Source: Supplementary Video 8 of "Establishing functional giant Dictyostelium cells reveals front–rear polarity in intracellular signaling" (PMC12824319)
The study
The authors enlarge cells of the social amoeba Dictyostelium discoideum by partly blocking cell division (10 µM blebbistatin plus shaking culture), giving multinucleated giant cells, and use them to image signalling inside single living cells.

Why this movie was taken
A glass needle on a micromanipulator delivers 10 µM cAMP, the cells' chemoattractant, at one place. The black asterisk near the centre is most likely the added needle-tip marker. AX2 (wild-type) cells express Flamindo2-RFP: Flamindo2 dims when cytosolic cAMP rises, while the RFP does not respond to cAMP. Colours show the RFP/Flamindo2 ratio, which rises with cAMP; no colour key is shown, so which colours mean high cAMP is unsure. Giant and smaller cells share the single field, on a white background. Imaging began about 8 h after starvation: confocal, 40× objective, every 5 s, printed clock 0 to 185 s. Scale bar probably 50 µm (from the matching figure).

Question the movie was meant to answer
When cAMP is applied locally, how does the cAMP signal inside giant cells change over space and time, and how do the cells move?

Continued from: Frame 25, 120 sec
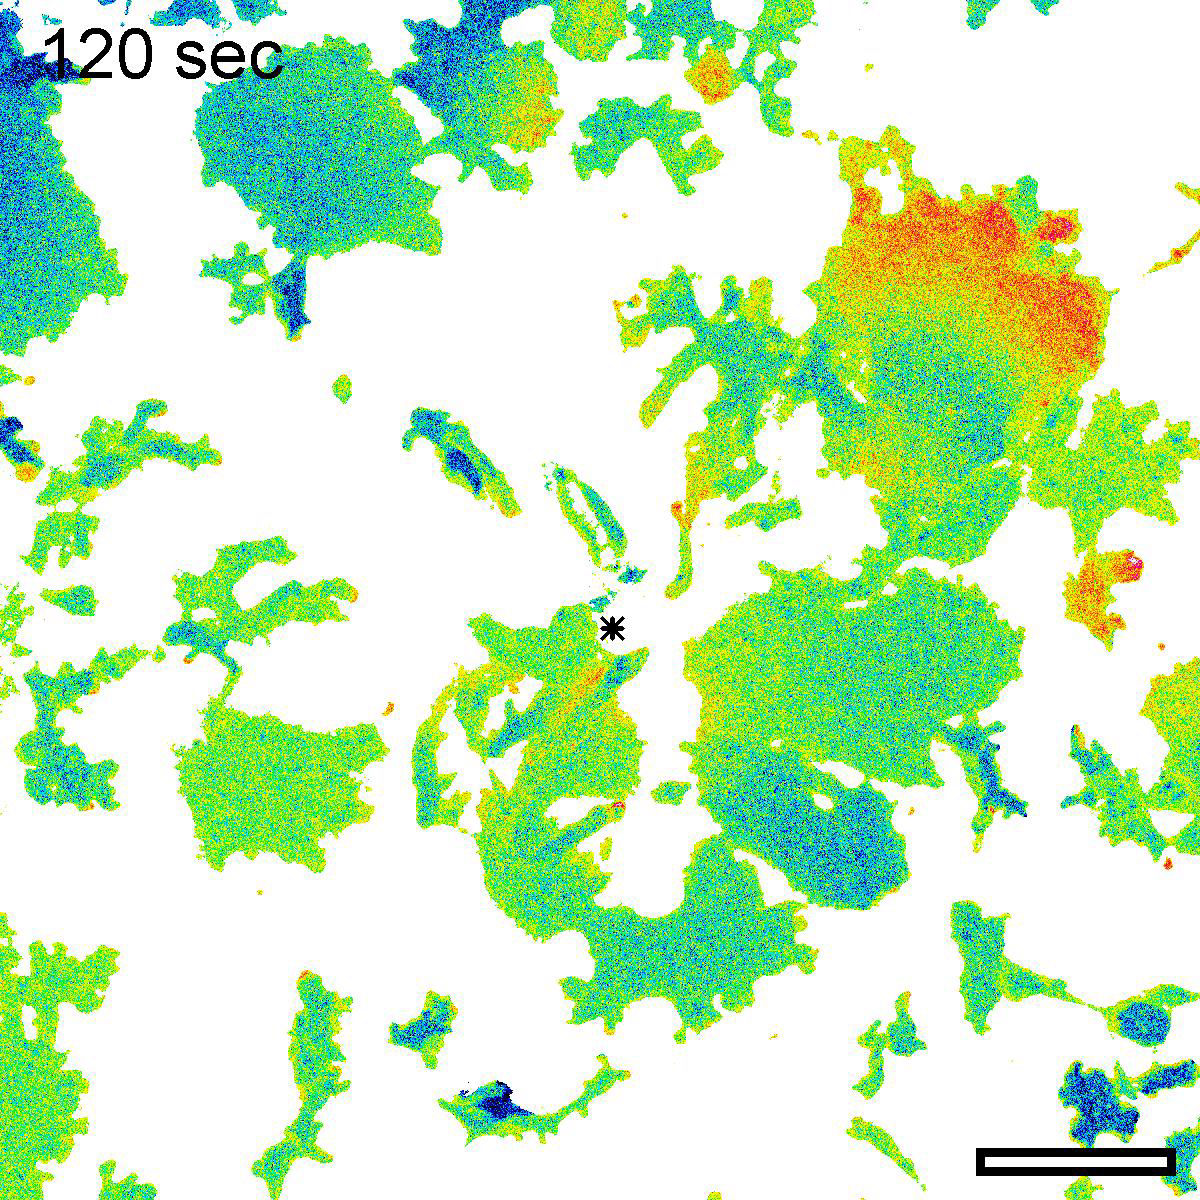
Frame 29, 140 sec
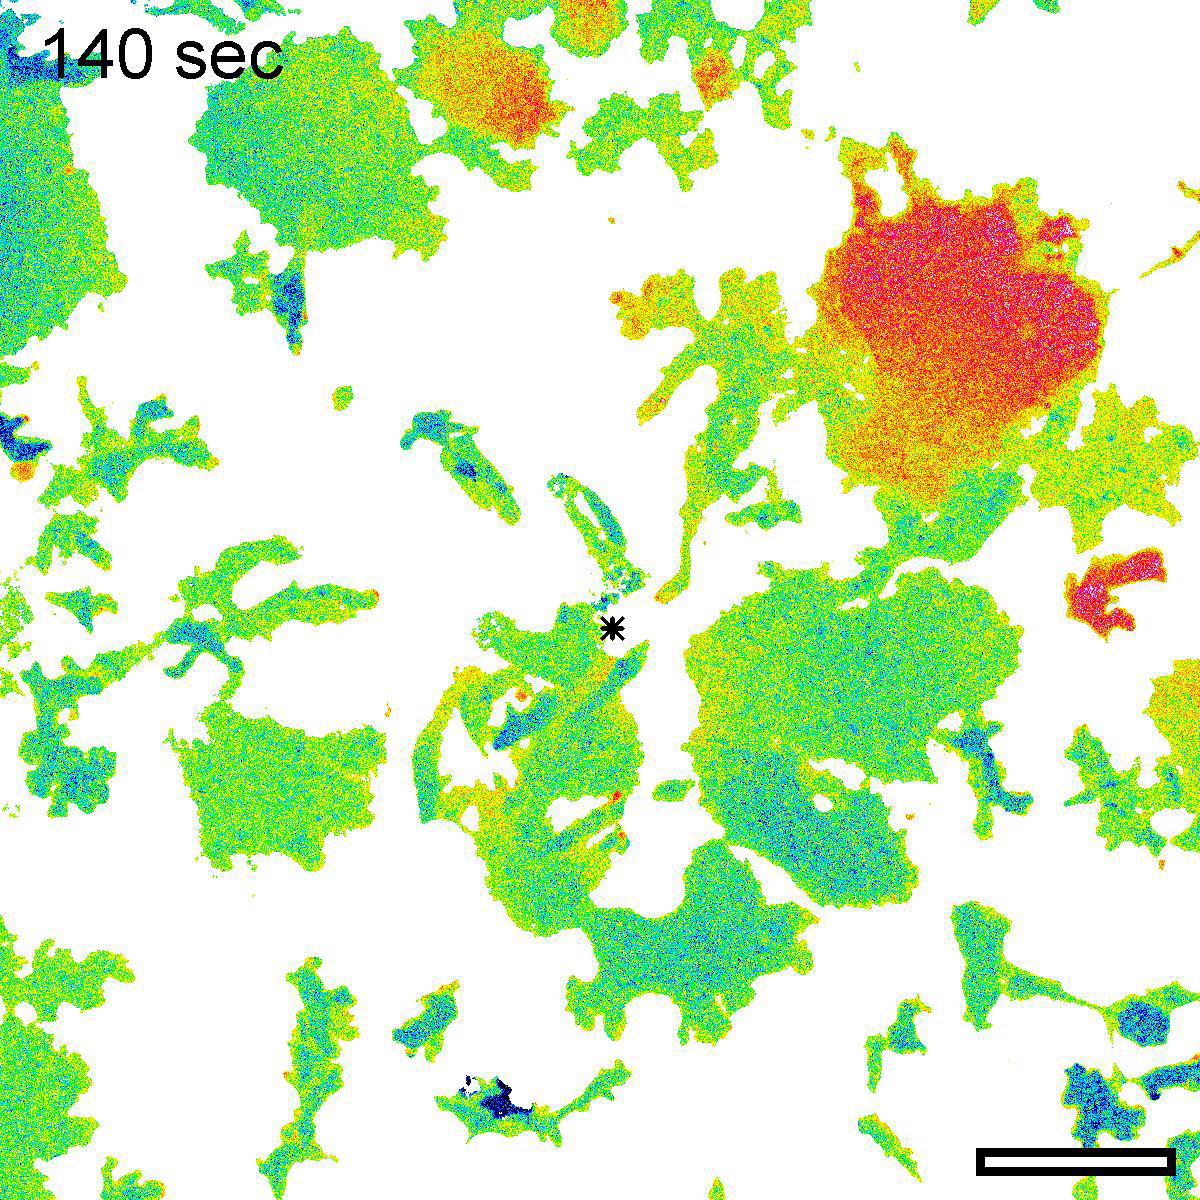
The large giant's cAMP pulse now crosses it from the far margin toward the needle (usual low-to-high scale). The high zone overtakes the low core by about 125 to 130 s and reaches the needle-facing end by 140 s, roughly 50 µm in 20 s if the bar is 50 µm. Diffusion could cover that distance, but the far side keeps rising too, so synthesis there probably still outruns phosphodiesterase breakdown. The separate cell touching its lower end rises only a little and keeps a sharp border, so the pulse respects the membrane.

The relay also advances outward: the distant giant that began rising fills with cAMP, then its neighbour and the next giant beyond rise modestly, strongest on their sides facing the active cells. This order fits secreted cAMP passing from cell to cell, triggered by the large giant or by a wave from outside.

The giant beside the needle barely changes. In other work, adenylyl cyclase stays adapted under continuous cAMP [PMC3795335], which could hold it down here. The lower giant abutting it does begin a modest rise. An arm of a smaller cell advances toward the needle, but the large giant still does not translocate.

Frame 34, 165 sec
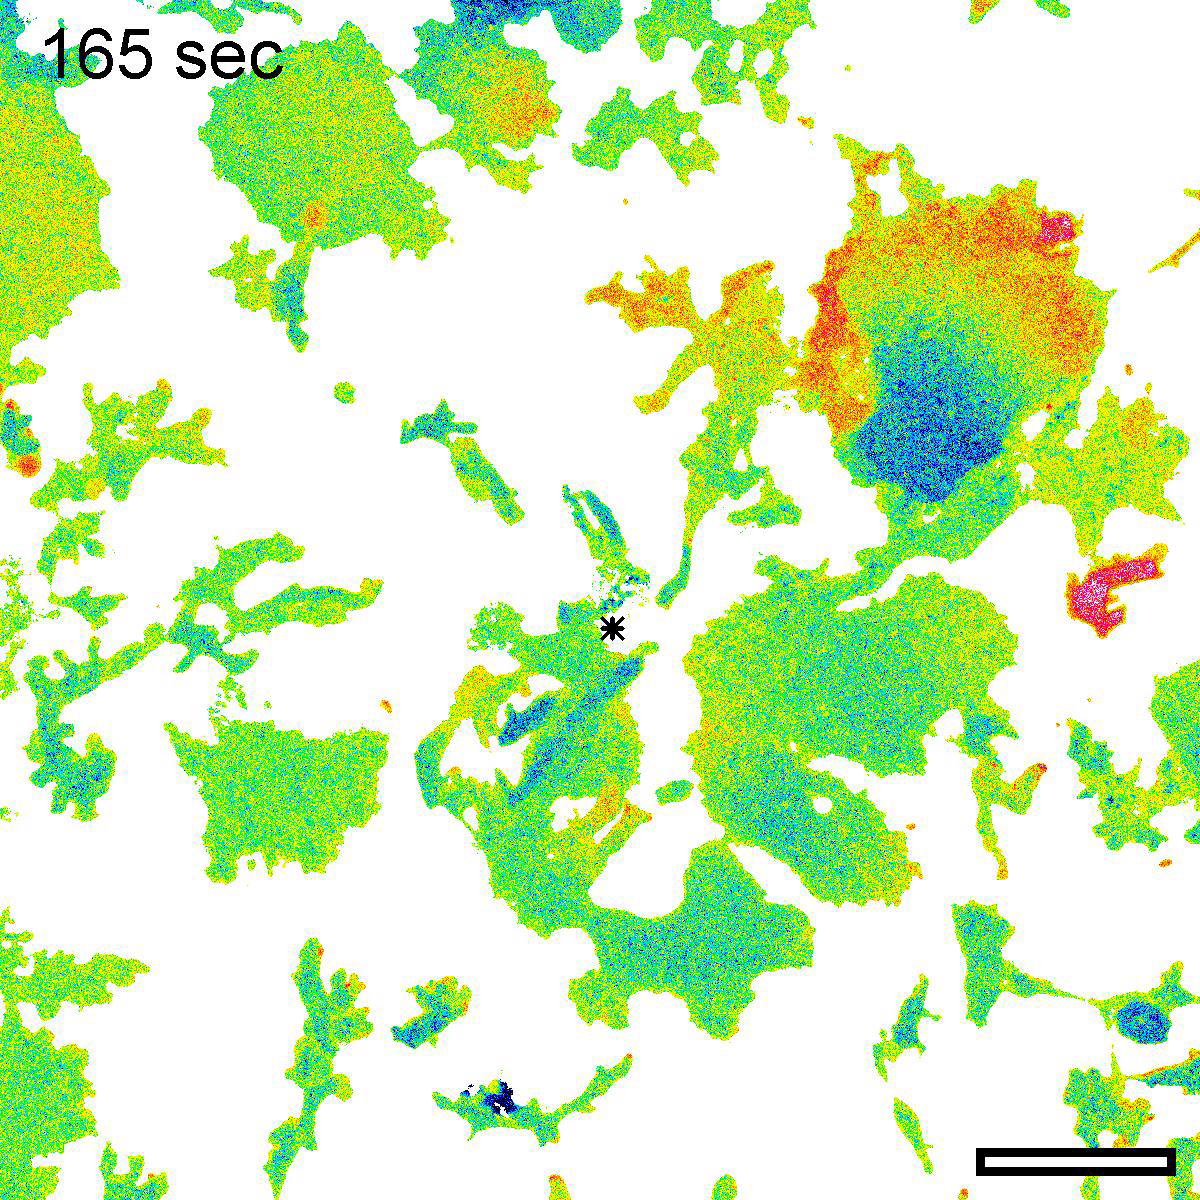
The large giant now ends its cAMP pulse, clearing it first where the main pulse arrived last (usual low-to-high scale). The needle-facing end begins falling around 150 s, drops steeply after 155 s and by 165 s is below the cell touching it, while the low zone spreads back toward the far margin, which dims but stays high. Phosphodiesterase (probably RegA) likely now outpaces waning synthesis, while the far margin may still make cAMP. A strip along its flank stays high or rises against a sharp border, so it is probably a separate cell.

The relay continues outward: the distant giant that rose earlier falls, keeping most cAMP on its side facing the large giant, while its neighbour peaks near 150 to 155 s and then eases, and the giant beyond still climbs. The giant beside the needle changes little, but the lower giant abutting it gains cAMP, mostly at its end away from the needle, and a small low cell beyond it starts to rise.

The large giant stays put. The branched cell's process, after advancing about 30 µm in all, halts roughly 13 µm short of the needle, and its tip loses signal while its opposite lobes gain cAMP. It has stopped beside a source now crowded with cells, so the halt does not count against chemotaxis.

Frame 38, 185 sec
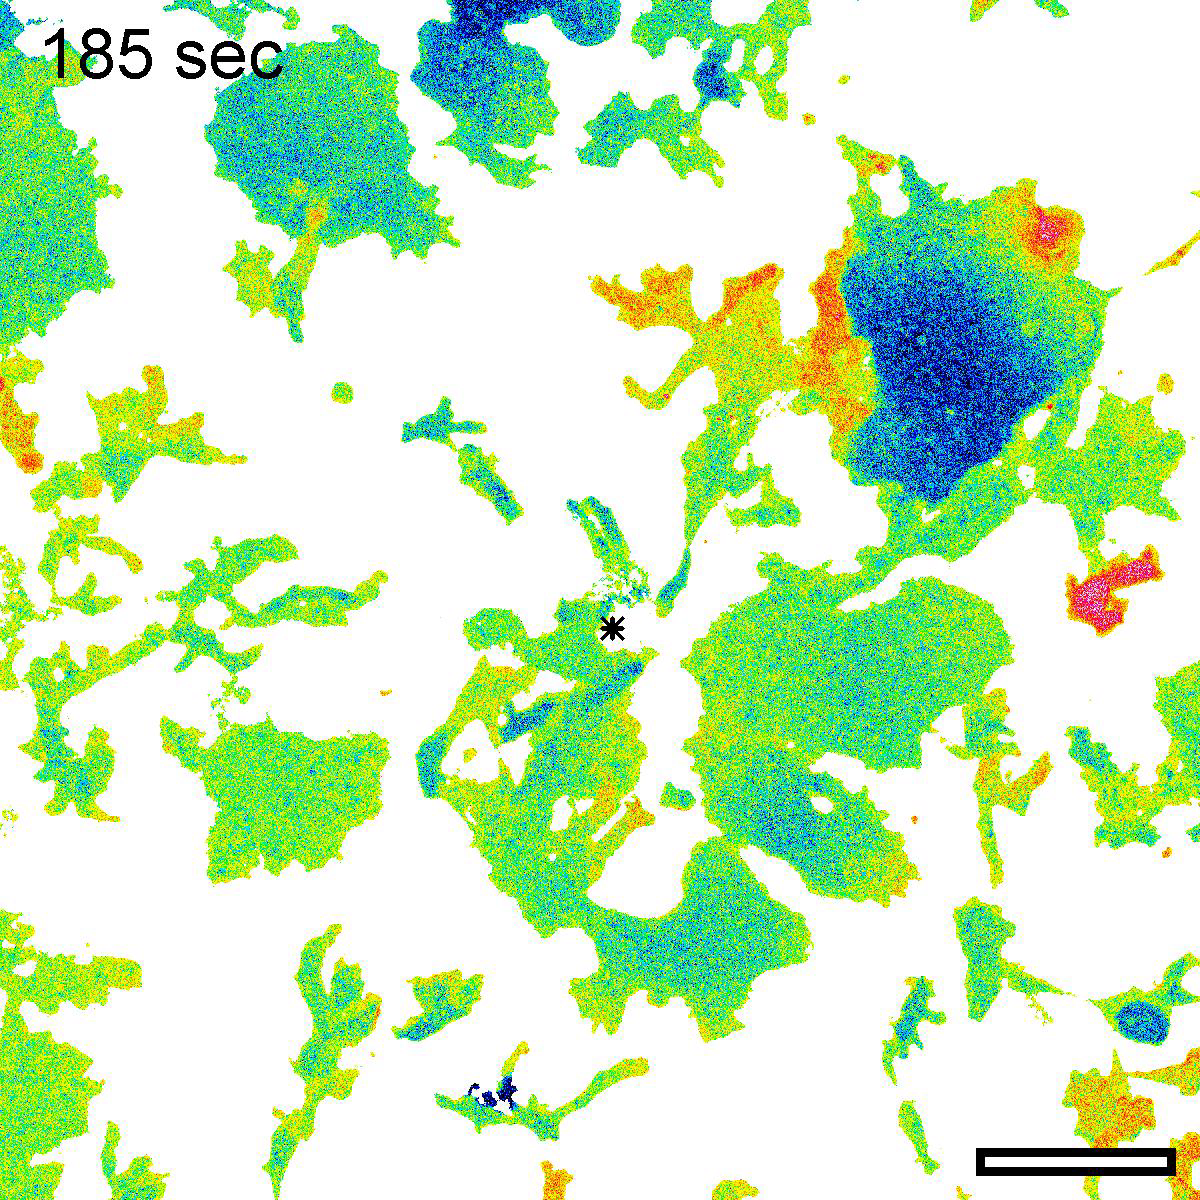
The large giant has now cleared most of its cAMP pulse (usual low-to-high scale). The low zone sweeps from the needle-facing end toward the far margin, about 25 µm in 20 s if the bar is 50 µm, and also deepens. Breakdown, probably by RegA, now outpaces synthesis across most of the cell. A small sharp focus at the far margin stays high, with a graded halo in the cytoplasm around it: either cAMP is still made there, or a separate small cell lies over the edge of a margin that is simply last to clear. The flank strip keeps its high ratio against the cleared cytoplasm, supporting a separate cell.

The distant giants also fall, now including the last to rise, so their pulses pass in sequence, as relay predicts. Small cells well beyond the needle, on the side opposite the large giant, reach a high ratio, perhaps relaying late or answering another source.

The giant beside the needle still barely changes. The large giant's outline hardly moves, and the branched cell's process thins without advancing, so neither gains ground, while the cells gathered at the needle tip stay there.

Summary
Starved Dictyostelium cells sense extracellular cAMP through receptors that activate adenylyl cyclase (known from other work). They secrete new cAMP to excite neighbours, while adaptation and phosphodiesterase end each pulse. I assume the usual low-to-high scale. Another movie of the study, without a ratio, supports it: there the pulse takes the colours of the thin cell edges, where Flamindo2 should be dimmest.

From 0 to about 40 s, the large giant beyond the needle loses cAMP almost uniformly. The giant beside the needle holds a modest rise along its needle-facing margin, already present at 0 s, which later softens. The large giant's needle-facing end starts to gain cAMP at about 40 s; its far margin follows at about 75 s, and by 95 s most of its margin is raised around a low core. The far margin then overtakes, and the high zone crosses the cell by 140 s. Clearance starts at the needle end around 150 s and is nearly complete by 185 s. Distant giants pulse in sequence from about 105 s, and scattered small cells rise by 185 s, as relay predicts. The giant beside the needle never pulses strongly.

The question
The movie answers this partly. Signals inside giants are clearly non-uniform: the large giant's rise starts at the end facing the needle, some 30 s before its far margin, and clearance also starts there. Its strongest rise is nevertheless opposite the needle, and fills the cell from that side. The needle-first onset fits local stimulation, and the far side fits relay, but the cause is unproven, because there is no pre-stimulus baseline, control or colour key, and a natural wave could have arrived.

Smaller cells do converge on the needle: the cell-covered area within 30 µm of it triples by 150 s, and one process advances about 30 µm. Giants respond less. The rounded giant's centre shifts about 9 µm, bringing it 7 µm closer. The large giant withdraws its far lobes by about 12 µm, mostly in the first minute, and its footprint shrinks by about a fifth, but its needle-facing edge gains no lasting ground.

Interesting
First, the giant beside the needle starts at intermediate cAMP and stays there, while many initially low cells pulse. Leaked or continuous cAMP may have adapted it; adenylyl cyclase stays adapted under continuous cAMP [PMC3795335]. Moderately sure of the pattern, not the cause. Test: record before needle entry, then compare buffer, brief pulses and sustained cAMP.

Second, the rounded giant advances without a visible cAMP surge, while the strongest responder stays put. Cells lacking adenylyl cyclase A can still move up a gradient [PMC3316131], so steering need not require a surge, but one advance could be random. Low confidence for giants. Test: track many giants, including adenylyl cyclase A mutants, with an actin reporter.

Third, the large giant's far margin rises second but highest and clears last, with a focus still high at 185 s, and a small cell past its flank stays high for over a minute. Adenylyl cyclase A is enriched at the rear of polarized cells [PMC5445419], which could make the withdrawing side the stronger source; slower breakdown or an overlying cell are alternatives. The persistence is clear, the cause unsure. Test: z-stacks with a membrane marker, tagged adenylyl cyclase A, RegA mutants, and local photoactivated adenylyl cyclase.

